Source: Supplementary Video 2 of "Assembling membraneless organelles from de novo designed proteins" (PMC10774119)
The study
The authors design an artificial polypeptide tag from two short helix-forming repeats joined by a flexible, disordered linker, fuse it to client proteins, and test how the fusions behave in E. coli and as purified protein in buffer.

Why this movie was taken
It is part of the in vitro variable-temperature microscopy of purified HERD-2.2–GFP, the tag fused to the green fluorescent protein mEmerald. There are no cells in the field. The sample has already been cooled and is being reheated; the variable-temperature work covered about 5 to 40 °C, but the exact ramp is not given and no temperature or clock is printed. The buffer is probably 125 mM NaCl, 20 mM Tris–HCl pH 7.5 with 4% PEG 3350 as crowder (not stated for this movie). Left panel: green fluorescence, showing where the fusion protein is. Right panel: probably the same field in transmitted light (grey). Scale bars 60 µm. Frame interval not stated.

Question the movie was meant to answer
How does the distribution of the protein in solution respond to the temperature change?

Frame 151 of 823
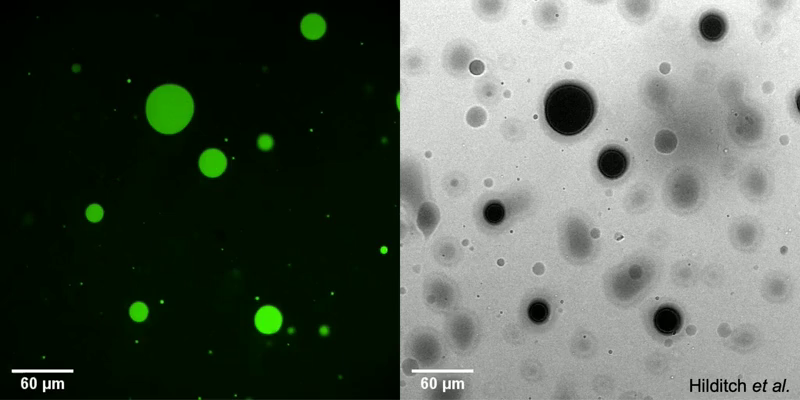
The system is a single purified protein, HERD-2.2–GFP, in buffer. Each tag carries two short helix-forming repeats joined by a disordered linker. The helices probably stick weakly to helices on neighbouring molecules while the linker keeps the network flexible, so many molecules can condense into a protein-rich liquid that coexists with a dilute solution. PEG, if present, would favour this by crowding. mEmerald reports where the protein is. Reheating tests whether that association is reversible: if cooling drove the demixing, warming should weaken the contacts and return protein to solution, whereas irreversible aggregates would persist.

At this point the protein is strongly phase-separated. mEmerald is concentrated in sharply bounded, round droplets, the largest nearly 50 µm across, with much smaller ones between them and little signal in the surrounding solution. Their roundness suggests that surface tension shapes a liquid, though one frame cannot prove fluidity. The large droplets probably grew by fusion or by taking up dilute protein during cooling. Most of these bodies look nearly black in transmitted light, probably because thick, dense protein absorbs, scatters or refracts the illumination. Darkness is not a reliable guide, however: one droplet about 15 µm across is as bright in mEmerald as the largest yet only grey in transmitted light, and a smaller, dimmer one also sits in a grey disc. Many other pale discs and blurred patches have no matching fluorescence, so they may be thin films, out-of-focus bodies or moisture on the cold glass.

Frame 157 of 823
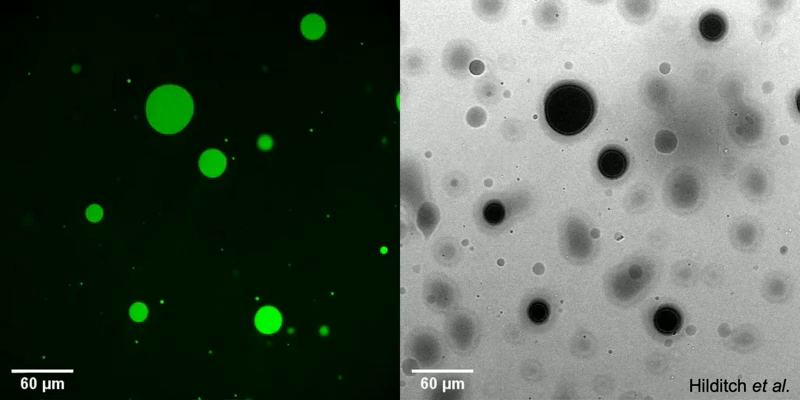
HERD-2.2–GFP stays demixed over these six frames. The mEmerald-rich droplets keep their sizes, sharp edges and positions, and even the smallest ones persist between them. Small droplets should be among the first to vanish if the solution became clearly undersaturated, because they have the most surface for their volume. Their survival suggests that the sample is still within the two-phase region, or that too little time has passed for a measurable loss of protein. At this stage molecules are probably still exchanging across each droplet surface, with escape and recapture nearly balanced, but unbleached fluorescence like this cannot show that exchange.

No droplets fuse or drift, so the largest are probably resting on the glass. The slight difference in fluorescence tone and background is too small to count as protein release. This stillness does not yet separate a reversible liquid from a stable aggregate; further warming has to do that.

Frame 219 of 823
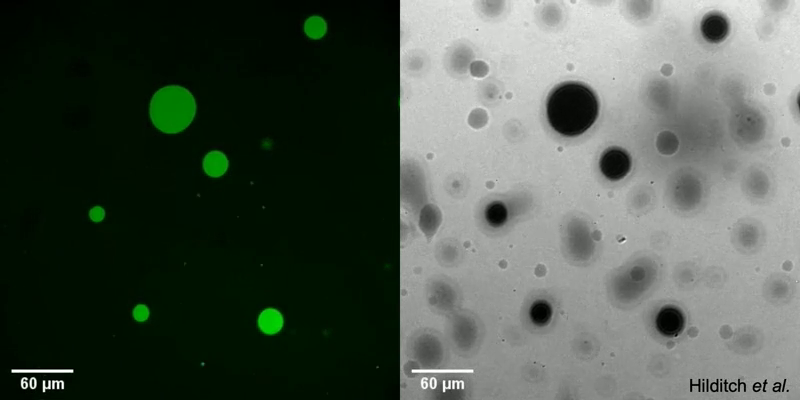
HERD-2.2–GFP is starting to return to solution, with the smallest condensates going first. Most fine mEmerald specks disappear, and the small bright droplet near the edge drifts, shrinks and vanishes without visibly fusing with another. The clearest loss is a mid-sized droplet beside the medium ones: it started about 15 µm across and as bright as the largest, and is now about 10 µm across and nearly faded. The remaining medium-sized droplets stay round but contract by roughly a tenth in diameter, while the largest narrows only slightly. Such size-dependent loss is expected if warming weakens helix contacts and raises the protein concentration needed for demixing, because small droplets have more surface for their volume. It argues against an inert aggregate. The surrounding solution does not visibly brighten, probably because released protein is diluted.

The mEmerald inside the large droplets dims by about a fifth whatever their size, so this is a shared effect such as bleaching, mEmerald's temperature sensitivity or looser packing of the dense phase. The fading droplet leaves a grey disc in transmitted light that keeps its size. Another disc likewise loses a small mEmerald spot, so at least some grey discs mark places where condensate sits or has sat.

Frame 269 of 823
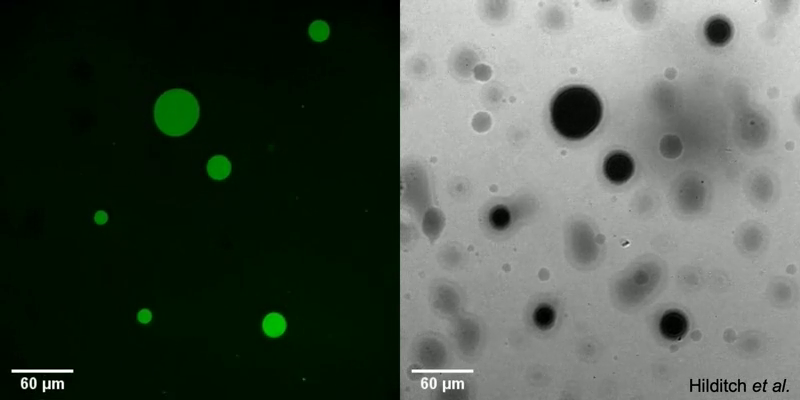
HERD-2.2–GFP keeps leaving its condensates slowly, molecule by molecule across intact surfaces. The remaining droplets stay round and separate, with no fusion or fragmentation. The two smallest lose about 2 µm of diameter (an eighth), the medium ones between 1 and 2 µm, and the largest about 1 µm. The surfaces therefore do not retreat equally; instead the loss in cross-sectional area is similar from droplet to droplet. That is the pattern expected when diffusion of released protein into a slightly undersaturated solution sets the pace. The black cores in transmitted light contract in the same order and by similar small amounts, while a speck of debris stays sharp, so this is unlikely to be focus drift. The fading mid-sized droplet next to the medium ones disappears from the mEmerald view, leaving only its grey disc, and the remaining fine specks thin out.

mEmerald also dims gradually inside the droplets while they remain dark in transmitted light, so dimming alone does not show that the dense phase is loosening. The surrounding solution still does not brighten measurably. The shared shift of everything in view, debris included, is probably stage or thermal drift, not droplet motion.

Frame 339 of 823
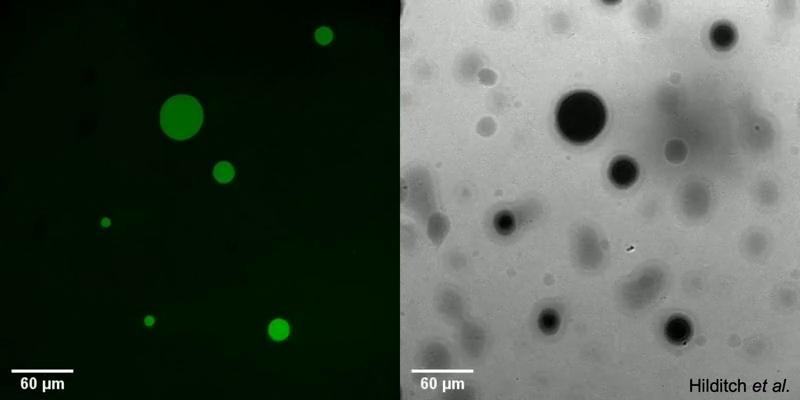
HERD-2.2–GFP continues to leave its condensates, and both views now show it. The mEmerald-bright discs contract: the two smallest lose about 30% of their diameter, roughly two-thirds of their volume if spherical, the medium ones about a tenth or slightly more, and the largest only about 4%. The black cores in transmitted light shrink too, by about a sixth in the two smallest, about a tenth in the medium ones and a few per cent in the largest. A nearby speck of debris keeps its sharpness, so a focus drift is unlikely to explain this. Warming that weakens helix contacts would do so.

The outer grey rim around each black core hardly moves while the core contracts inside it. The droplets probably rest on the glass with their edge held in place, so that they thin towards the rim as well as narrow; a separate surface film would look similar. If fluorescence comes from a section above the glass, a thin remnant could become invisible there before it is gone.

The protein clearly remains demixed: the large droplets stay round and separate, without fusing. mEmerald keeps dimming by a similar fraction in all of them, and the solution has not clearly brightened.

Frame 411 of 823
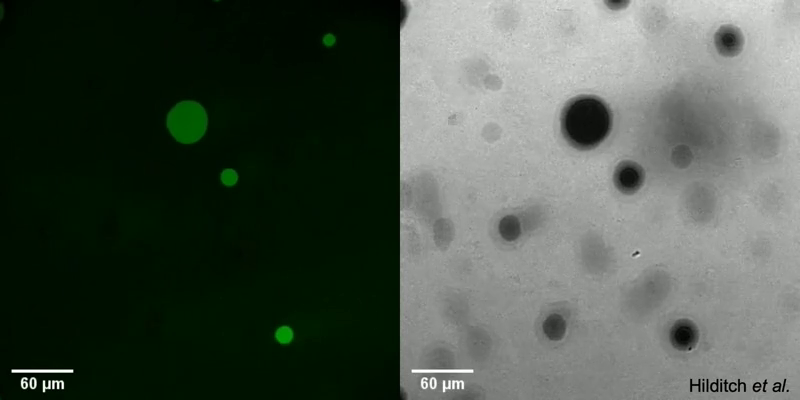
HERD-2.2–GFP is clearly leaving its condensates and its arrival in solution can now be seen, as expected if warming weakens the helix contacts. The two smallest mEmerald-bright droplets shrink and disappear at almost the same time without fusing, and the black cores at the same places in transmitted light vanish with them. The survivors stay round: the next smallest loses about a third of its diameter, the two medium ones about a fifth and the largest about 6%, with dark cores contracting inside greyer rims. A nearby speck of debris stays sharp, so focus drift is an unlikely explanation.

Faint mEmerald plumes appear beside the large and medium droplets and beside the two vanished ones, all on the same side. This is probably freshly released protein carried by a slow flow, since diffusion alone would make even haloes. The solution as a whole also begins to brighten slightly.

Grey discs remain where the two droplets vanished, still absorbing or scattering light, and a plume still leads from each. They may be thin protein caps left on the glass outside the fluorescent section and still dissolving, although another surface film is possible. Many other pale discs are fading as well. Dissolution is incomplete, but an inert aggregate does not fit these droplets.

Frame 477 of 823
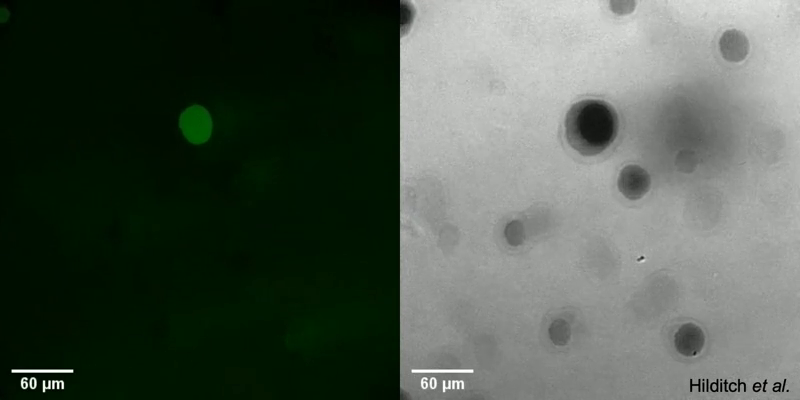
HERD-2.2–GFP is dissolving quickly now. Three mEmerald-bright droplets shrink, fade and vanish without fusing: the one farthest from the large droplet goes first, and the other two disappear close together. Only the largest and a faint one at the field edge remain fluorescent. The largest loses about 6 µm of diameter while the smaller ones lose all of their 12 to 18 µm. Faster loss at smaller radius is expected if diffusion of protein away from the surface sets the pace. Each surviving droplet also loses area about twice as fast as in the previous interval, probably because continued warming makes the solution more undersaturated.

The protein is accumulating in solution: the background brightens across much of the field, most near the vanished droplets, and the plumes strengthen, all pointing the same way. A slow flow past the droplets would do this.

The largest droplet becomes slightly oval and shifts about 5 µm towards its plume relative to debris, so its dark core withdraws mainly from the upstream side and exposes a grey crescent. The grey discs outlast the fluorescence and plumes still start at them, so they are probably thin remnants on the glass that still release protein, though an insoluble film cannot be excluded.

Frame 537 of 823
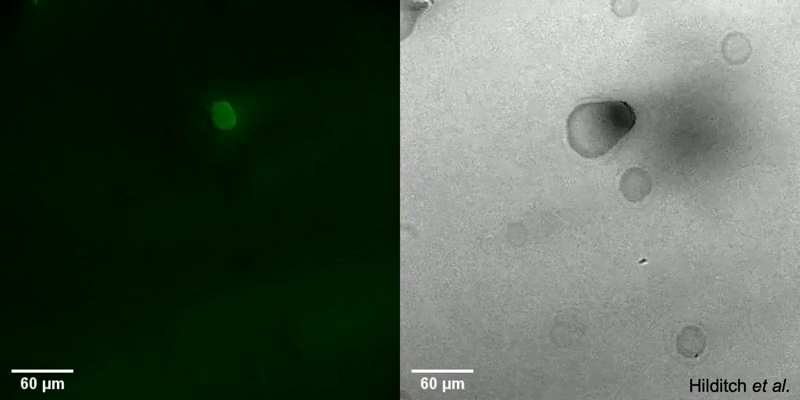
HERD-2.2–GFP has now left nearly all its condensates. The last large mEmerald-bright droplet narrows from about 36 to 28 µm, losing roughly half its volume if near-spherical, and the mEmerald haze spreading ahead of it is probably freshly released protein.

The droplet also travels about 30 µm, increasingly fast, while debris barely moves. It goes the way the protein plumes already pointed, and the small remnant at the field edge shifts in the same direction. Flow of the solution is therefore a likely cause, perhaps helped by a gradient in temperature or protein that changes surface tension. The droplet leaves its grey footprint behind and stretches it into a pear shape, as if the rear edge stays held on the glass while the liquid is drawn forward.

The isolated grey discs clear to faint outlines without shrinking much, and the mEmerald plumes beside them weaken late in the interval as they clear. That fits thin protein remnants dissolving in place, although residual films that swell with solvent remain possible. The solution keeps brightening, most in a broad band downstream of the vanished droplets. Little insoluble bulk is evident.

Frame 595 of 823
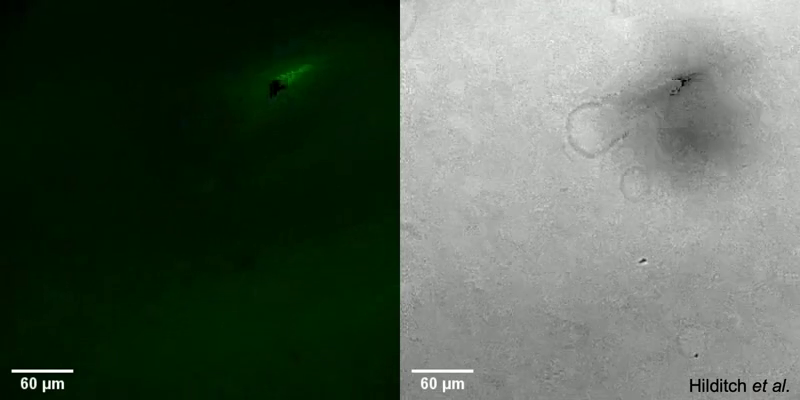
HERD-2.2–GFP loses its last recognisable droplet in this interval, so round, mEmerald-rich condensates no longer remain in the field. The droplet first keeps contracting and travelling while nearly round, then is drawn out along its path to about 31 by 19 µm, and soon gives way to a fluorescent streak within a widening haze. Its motion speeds up from under 1 µm per frame to well over 1.5 µm per frame in the streak. Flow is therefore probably drawing out the softening droplet and its released protein, since diffusion alone should spread it evenly; what drives the flow is not visible.

Blocky dark patches beside the streak in both views look like video compression failing on a moving edge, so they are not evidence of an insoluble remnant, and the streak's ragged detail should not be read literally either.

The grey bodies, including the stretched footprint, clear to faint stationary outlines, as expected if a last thin layer on the glass dissolves and leaves only a trace of its edge. Away from the streak the solution has continued to brighten, which supports release of protein over bleaching. The broad blurred shadow persists without matching fluorescence, so it is not evidence of condensate.

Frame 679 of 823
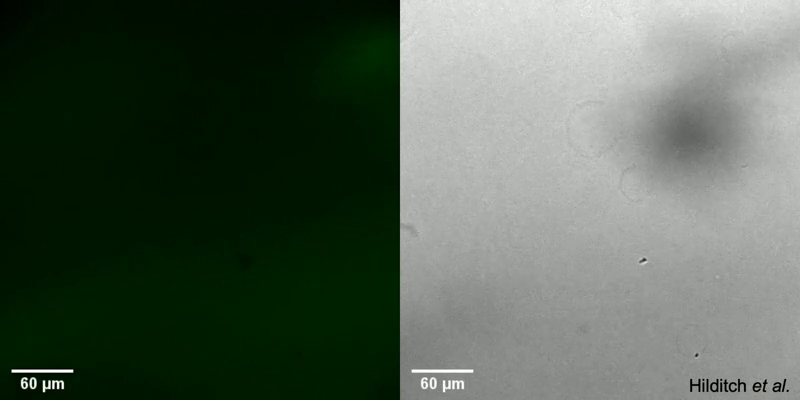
HERD-2.2–GFP from the last droplet is now mixing into the surrounding solution. The mEmerald-rich streak gives way to a smooth plume, which travels several tens of micrometres toward the field edge, broadening and fading. A soft dark band follows the same path in transmitted light and also fades, so both views fit dispersing protein rather than bleaching alone. Flow probably carries the plume while diffusion blurs it. Some protein is leaving the field, so its dimming does not measure dilution alone.

The blocky dark patches vanish in one step as fine detail across the field refreshes, as compression artefacts would, and the streak's sharp core is lost in the same step. No bright, sharp-edged protein residue remains where the droplet was. Elsewhere the diffuse mEmerald signal keeps rising a little and evens out, consistent with protein from the vanished droplets spreading through the solution. The faint grey outlines weaken further. The large shadow stays put without fluorescence, so it is probably out-of-focus material or moisture. With no droplets re-forming, warming appears to have taken the visible protein into the one-phase state.

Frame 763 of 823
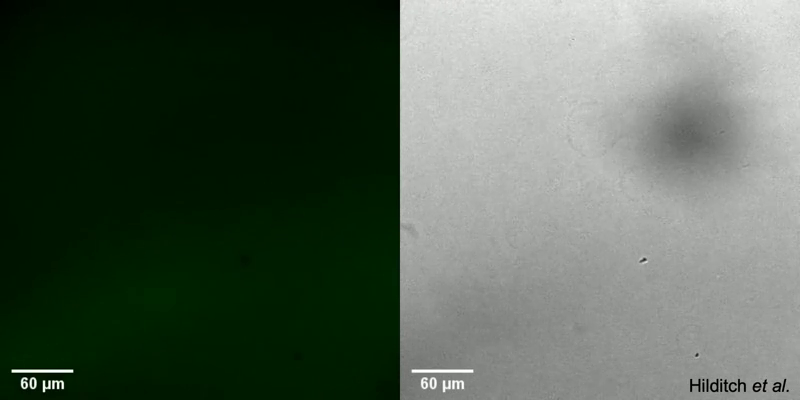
HERD-2.2–GFP now appears fully dispersed, with no droplet left in view to feed the solution. The last mEmerald-rich plume keeps fading as it slides out at the field edge, leaving only a trace by about halfway through the interval. Its faint dark band in transmitted light disappears at about the same time, which supports both being the same protein, carried off by flow and blurred by diffusion. No droplets re-form, as expected if the sample is now above its demixing temperature and helix contacts are too weak or brief to hold a dense phase.

The solution is not still. A broad, diffuse band of mEmerald remains, and a slightly brighter tongue enters it from the opposite edge and advances by several tens of micrometres while debris stays fixed. Slow flow is probably bringing in dilute protein from outside the field. The average mEmerald level hardly changes, and is well above its level when droplets were still abundant. The fixed speck of debris stands out dark against it, so this is real light from dissolved protein rather than camera offset alone. The faint outlines barely persist, perhaps as surface traces. Only renewed cooling could show whether this protein can condense again.

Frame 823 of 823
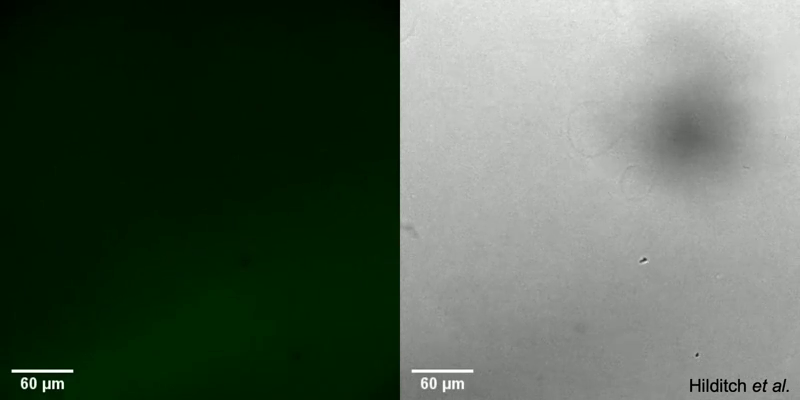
HERD-2.2–GFP stays in the one-phase state to the end, while its dilute protein is still being redistributed, probably by slow flow. No round, mEmerald-rich droplet re-forms. The diffuse tongue of mEmerald brightens slightly and its front moves on by several tens of micrometres while debris stays fixed, and a soft shadow in the corresponding part of the transmitted-light view thins and shifts the same way. The average mEmerald level of the field stays steady meanwhile, so the protein is being moved and mixed rather than newly condensed or lost. The change is faint, and compression limits how well it can be traced.

Two thin circular outlines remain without matching fluorescence, where the largest droplet and its neighbour once sat, so traces of their edges on the glass fit better than surviving condensate.

Overall, the movie shows droplets formed before reheating dissolving without visible bulk residue, while the surrounding solution gains mEmerald. That fits demixing favoured by cold, with warming weakening the helix contacts, but it measures neither the transition temperature nor the helices themselves.

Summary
HERD-2.2–GFP is a purified protein whose helix-forming repeats probably stick weakly to neighbouring molecules, while the flexible linker lets the dense phase stay fluid. On cooling it had separated into mEmerald-rich droplets up to nearly 50 µm across, in a dilute solution. No clock or frame interval is given, so times are frame numbers.

Fine specks were lost by about 219 and a 15 µm droplet by about 270, while the larger ones shrank slowly in both views with debris staying sharp. Two more droplets vanished near 371 and three between about 437 and 475, as shrinkage sped up. From about 371, one-sided plumes of mEmerald led from the droplets and the solution brightened. The largest droplet shrank, travelled and was drawn into a streak by about 577 to 595; its plume had nearly left the field by about 720. No droplets re-formed by 823. Warming probably weakened the helix contacts and raised the protein concentration needed for demixing.

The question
The protein redistributes from dense droplets into solution during reheating: the movie answers this clearly for direction, partly overall. Frames 151 and 269 show the demixed state, 477 shows most droplets gone, 595 the last one dispersing, and 823 no droplets. Dark cores and mEmerald droplets shrink together, and the diffuse mEmerald signal rises by about half to double in most of the field between 339 and the end, so bleaching or focus drift alone cannot explain the loss. No bulk residue is evident. The companion movie shows the opposite change in another field: diffuse signal falls as hundreds of droplets appear. Without a temperature readout, neither gives a transition temperature. Recondensation of this same sample is not shown, so a full cycle is unproven here. Nor does the movie show the helix contacts, or a control held at constant temperature.

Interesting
1. The last droplet moved about 30 µm between 477 and 537 and kept accelerating, in the direction its plume and its neighbours' plumes already pointed, while debris stayed fixed. A flow of the solution explains both; thermal convection could drive it. A gradient could add to it: other protein condensates swim toward conditions that favour their dissolution, through differences in surface tension (PMC11082165). The movement is clear; its cause is a guess. Tracer beads and a reversed thermal gradient would separate these.

2. Grey discs kept their width after the fluorescence vanished, cleared slowly, and left faint outlines. Plumes of mEmerald still started at the later ones, weakening as they cleared. They may be thin protein caps held on the glass outside the optical section, so disappearance in fluorescence may precede complete dissolution. I am moderately confident; no plume was seen at the earliest discs, which could be other films. Changing the glass coating and imaging through the chamber depth would test this.

3. Squared diameter fell at a similar rate in droplets from 18 to 49 µm, about 1 to 2.5 µm² per frame up to 339, then two to four times faster. That fits diffusion-limited dissolution with a drive that grows as the sample warms; I am moderately confident, since the optical section and flow also matter. Small temperature steps with three-dimensional imaging and a known frame interval would turn this into a rate.

